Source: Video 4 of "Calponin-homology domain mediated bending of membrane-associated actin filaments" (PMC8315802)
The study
The authors work with purified proteins on glass-supported lipid bilayers. They tether an actin-binding fragment of the fission yeast IQGAP protein Rng2 (residues 1-189, containing a calponin-homology domain) to nickel-chelating lipids by a hexa-histidine tag, and use TIRF microscopy to study how actin filaments behave on it.

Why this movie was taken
It follows already polymerised filaments arriving on a bilayer carrying the fragment with its tag at the C-terminus (Rng2(1-189)-His6); a companion movie uses the N-terminal tag. Rabbit muscle actin is labelled with Alexa488 (gray); capping protein labelled with SNAP647 (cyan) marks filament plus ends. There are no cells. Two example sequences are shown side by side, each with its own clock in seconds. The left one runs from 0 to 4 s; the right panel is black in the last frame, apparently because its sequence is shorter. Many frames are repeats (26 frames, about 9 distinct). Scale bars 1 µm.

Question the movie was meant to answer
What do filaments do as they land on this membrane, and is there any relation to the position of the plus end?

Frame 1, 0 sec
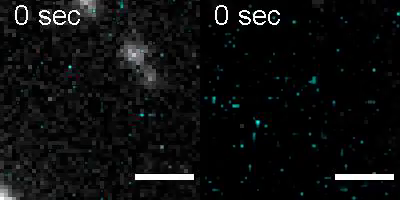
This is a minimal, cell-free actin cortex: a fluid lipid bilayer on glass carries the actin-binding fragment of Rng2, the fission yeast IQGAP that helps organise the cytokinetic ring. The C-terminal His tag anchors each fragment to nickel-chelating lipids, leaving its calponin-homology domain to catch filaments from solution. The filaments are already polymerised and capping protein blocks their plus ends, so actin signal that lengthens here should mainly report more of a filament reaching the membrane, not growth. No motor is listed, so any shape change would have to come from binding, thermal motion or flow. Bare actin is stiff, with a persistence length near 10 µm in other work, so a micrometre-scale filament should settle almost straight. The test is whether membrane-bound Rng2 changes that, and whether any bend has a fixed sense relative to the plus end.

At 0 s, capture has barely begun. TIRF excites only the thin layer next to the bilayer, and in the left example a faint, two-part actin patch about half a micrometre long is probably the first segment of a filament to come within reach. The right example shows no clear filament yet. Capping protein appears as scattered specks, many probably unbound molecules or noise, so no plus end can be assigned.

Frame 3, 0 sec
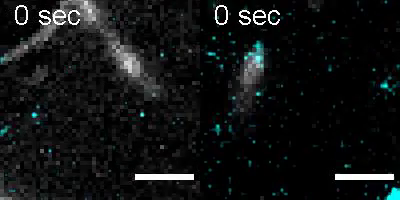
Filaments are now being captured along their length, within the same clock second. In the left example, actin fills in a straight stretch of about 2 µm running through the earlier patch and the signal at the top edge. This supports reading those as first contacts, with more Rng2 fragments then pulling the intervening actin into the evanescent field. Growth cannot explain it: 2 µm is roughly 700 subunits, far too many for under a second, even without capping. A second arm meets this one at a sharp angle near the top edge; it could be a kinked filament or, perhaps more likely, two overlapping ones.

In the right example a segment just over 1 µm long appears, with capping protein clustered at its upper end, probably the plus end. Actin fades toward the opposite end, suggesting that this end is still raised or fluctuating above the bilayer. Both stretches remain nearly straight, so Rng2 binding has not yet visibly bent them.

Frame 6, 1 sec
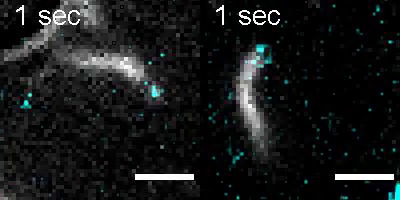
Both captured filaments now bend as they bind, instead of settling straight. In the left example, the body swings sideways while the tip near the capping-protein spot barely moves, turning the straight stretch into an arc. The spot now marks this end as the probable plus end. The right filament, still capped at its upper end, shows more of its length at the membrane, nearly 2 µm, with a clear bend.

Read from the plus end, both curve counterclockwise, by roughly 50°. Thermal bending of actin this length would typically be about 25°, so chance is not excluded, but the shared sense hints at a polarity-dependent bias. Rng2 fragments probably bind the helical filament asymmetrically, and surface anchoring could convert strain or twist into in-plane bending.

The left example's other arm and a top-edge piece stay put as this filament swings, so the earlier sharp corner was probably overlap, and the 2 µm straight stretch may have combined two filaments.

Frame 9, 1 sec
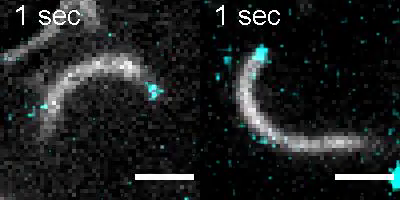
Capture now spreads from the plus end toward the free, presumably minus, end, and the filaments lie down along a curve. Contact grows from just under 2 µm to about 2.7 µm on the left and 3.2 µm on the right. In both, the capped end and the first micrometre of actin next to it stay within about 0.06 µm of where they were, while the distal part swings around or first appears already bent. Rng2 therefore probably zippers each filament down and fixes the bend as it goes.

From the plus end, both now turn counterclockwise by about 135°, with mean radii a little over 1 µm. Thermal bending would typically give about 30°, so chance alone, left open earlier, is now unlikely. The bending cost, roughly 9–10 kT, could be shared among many Rng2–actin bonds without a motor. In other work, even sparse binding of this Rng2 domain tightens the actin helix (PMC9610768), so strain within the filament is a plausible source of the bend. Flow could still contribute. The right filament's far end stays fairly straight, perhaps because it has only just landed, and the left's neighbour, of unknown polarity, bows only slightly.

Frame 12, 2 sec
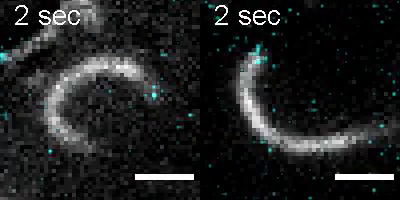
Curling continues at the freshly captured end, and on the left the filament is starting to close into a ring. Its outermost half micrometre, dimmer than the rest and so probably still partly raised, swings inward by up to 0.2 µm. The capped end and the first 2.3 µm or so keep their path to within about 0.03 µm. Contact grows to about 3.3 µm, turning roughly 200° counterclockwise from the plus end, with a mean radius near 0.9 µm. Thermal bending would typically give about 35°. Neighbouring actin stays put, which gives no sign of flow, although bound actin is a weak flow marker.

On the right, the far end that was straight now bends the same way, to about 150°, as a fainter extension, probably still being captured, reaches the panel edge. The first 2.75 µm of this filament does not shift either.

Bending thus advances as a front: behind it the curved actin is held, and beyond it the loosely captured end still swings. This supports Rng2 fixing the bend as it zippers the filament down, rather than tethers sliding to reshape the whole arc. The left bend now costs roughly 18 kT, plausibly paid by many Rng2–actin bonds.

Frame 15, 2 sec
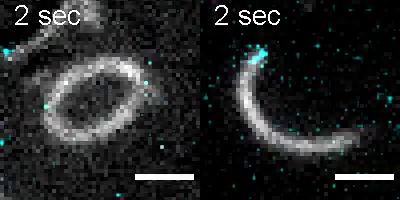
On the left, the filament has curled far enough for its distal end to meet the region of its capped end, forming a ring. Contact grows from about 3.3 µm to a ring about 4.2 µm around, plus a short stub, in under a second. The arc already laid down keeps its path, and only its last 0.3 µm or so moves, by about 0.2 µm, before the filament runs on, unbroken, to the plus-end region. That is too fast for growth, so Rng2 is probably capturing the last free stretch and extending the curve. Faint actin beside a now weak capping-protein signal, just outside the junction, suggests that the ends meet or overlap rather than anneal.

The counterclockwise turn is now close to 360°, against about 40° expected thermally. The bending cost, roughly 45 kT, would need many Rng2–actin bonds along the filament. The ring is oval, about 1.6 times longer than wide, so bending is still uneven.

On the right, curvature barely changes and capping protein still marks the plus end. The faint distal extension has disappeared, so it was not yet securely captured; it probably lifted out of the evanescent field, though breakage is possible.

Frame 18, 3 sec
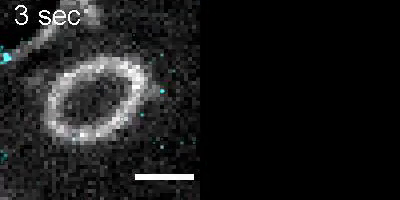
The ring holds its shape while its ends probably overlap further. On the left its path barely shifts and its outline becomes slightly rounder, but actin at the junction and along the arc just behind it brightens by about a fifth overall, against roughly 5% elsewhere. This is what a distal part lying down farther alongside the plus-end region would do. A free actin filament this long should spring open in roughly 0.1 s, so persistence across this interval suggests that many Rng2 bonds, perhaps with the overlap itself, oppose its elastic recoil.

A faint actin stub still projects outside the junction, now with a capping-protein speck at its tip. It lies where the dim capped end has been since it first landed and is about as bright, so the original plus end is probably left outside as a short tail while the distal part closes against the filament's side, rather than the ends annealing. A single speck is weak evidence by itself.

The neighbour has stronger capping protein at its lower end, probably its plus end, yet is only slightly bowed. Capture therefore does not curl every filament equally fast; too few Rng2 bonds or contact with nearby actin could explain this. The right sequence has ended, so its blank panel does not report actin loss.

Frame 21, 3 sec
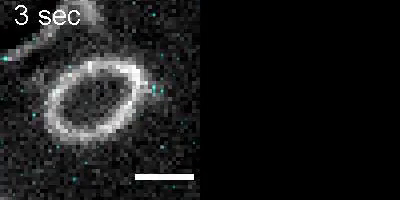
The ring is holding its shape: on the left its size, position and oval outline are essentially unchanged, and the slight rounding noted earlier has not continued. The filament appears to have reached a balance in which Rng2 bonds to the bilayer, probably helped by contact where its ends overlap, resist elastic recoil. Without such restraint, actin this long should straighten well within this interval.

Capping protein is again present on the short stub outside the junction, now as two close specks. Its recurrence there strengthens the case that the plus end projects as a short tail while the distal part closes the ring against the filament's own side. Actin remains brightest beside this junction, as overlap would predict, and the overlap signal is no longer rising.

The neighbour's capping protein is dimmer but stays at the same end, supporting that end as its plus end. This filament still does not curl beyond a slight bow. Crossing actin is not needed to explain that: in the companion movie of the N-terminally tagged fragment, some lone filaments also stay only gently bowed for tens of seconds.

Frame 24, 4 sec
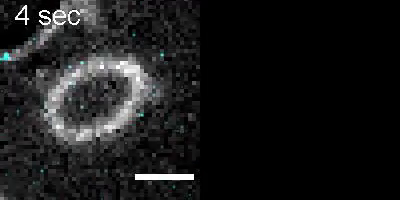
The ring stays closed, so Rng2 bonds, probably helped by end overlap, are still holding the bend against actin's elastic recoil. Its size, place and oval outline match the previous frame, and it has neither opened nor tightened. Its total actin signal is within about 2% of the previous frame, so there is no sign of filament loss or further capture. The stub outside the junction keeps its actin signal, with only weak capping-protein specks left, so the tail is still at the membrane; uncapping cannot be inferred from so weak a signal.

The neighbour, whose capping protein is strong again at its lower end, keeps a slight bow. Read from this probable plus end, it turns counterclockwise, the sense seen in both examples, but by only about 20°. It has fluctuated between roughly 10° and 30° since the 1 s frames without a trend, which is close to thermal expectation. It therefore gives at most weak support for a polarity rule, and shows that a filament can stay at this membrane for seconds without curling up.

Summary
This motor-free system couples preformed, plus-end-capped actin filaments to a fluid bilayer through C-terminally tethered Rng2(1-189). At 0 s only straight stretches of up to about 2 µm are at the membrane. By 1 s both filaments have more actin within TIRF range and are bending, while their capped ends hardly move. Contact passes 3 µm during the 1–2 s clock readings, far too fast for polymerisation, so it reports capture. Bending advances as a front: curved actin near the plus end keeps its path while the freshly captured end swings inward. At 2 s the left filament's distal part meets the plus-end region to form an oval ring about 4.2 µm around. The right filament reaches a turn of about 150°, then its sequence ends. At 3 s actin at the left junction brightens, probably as the ends overlap further, and the ring stays closed through 4 s without tightening. Many Rng2–actin bonds probably pay the bending cost and resist elastic recoil. Rng2 itself is not imaged, so its role is inferred from the design of the assay.

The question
Filaments curl as they land, and the bend has a fixed sense in these examples: followed from the capped plus end, both turn counterclockwise as displayed. The 1 s frames show bending begin with capping protein at one end, the 2 s frames show strong curvature in both and closure on the left, and the 3–4 s frames show the ring persisting. The movie answers clearly that these filaments bend. It answers the plus-end relation only partly: two selected filaments agreeing could happen by chance half the time, capping signals are noisy, and the slightly bowed neighbour adds only weak support. A review of work with the membrane-tethered Rng2 domain describes the bending as consistently anticlockwise (PMC10111394), which fits. Without a Rng2-free control, the movie cannot prove the cause.

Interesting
1. *The bend is laid down and held.* From 1 to 2 s the first 2–3 µm of each filament keeps its path to within a few hundredths of a micrometre, while only the outermost half micrometre or so still swings. This suggests that Rng2 zippers the filament down with its curvature already set. I am fairly confident of the movement, less so of the mechanism. Compare fluid and gel-phase lipids while tracking single Rng2 molecules.

2. *Closure may be by overlap.* At 3 s a faint stub, with a capping-protein speck, projects outside the ring where the capped end first landed, and the junction beside it brightens. The plus end may stay as a tail while the distal part adheres alongside it, so curling could start bundles. Confidence is moderate. Label both ends, measure actin intensity at the junction, and vary filament length.

3. *The neighbour barely curls.* It keeps a slight, fluctuating bow of about 10–30° from 1 to 4 s, while the other filament closes. It may have fewer Rng2 bonds, or nearby actin may restrain it; but some lone filaments in the companion movie of the N-terminally tagged fragment also stay gently bowed, so crossing is not required. Confidence in any cause is low. Compare isolated and crossing filaments across Rng2 densities, with Rng2 labelled.

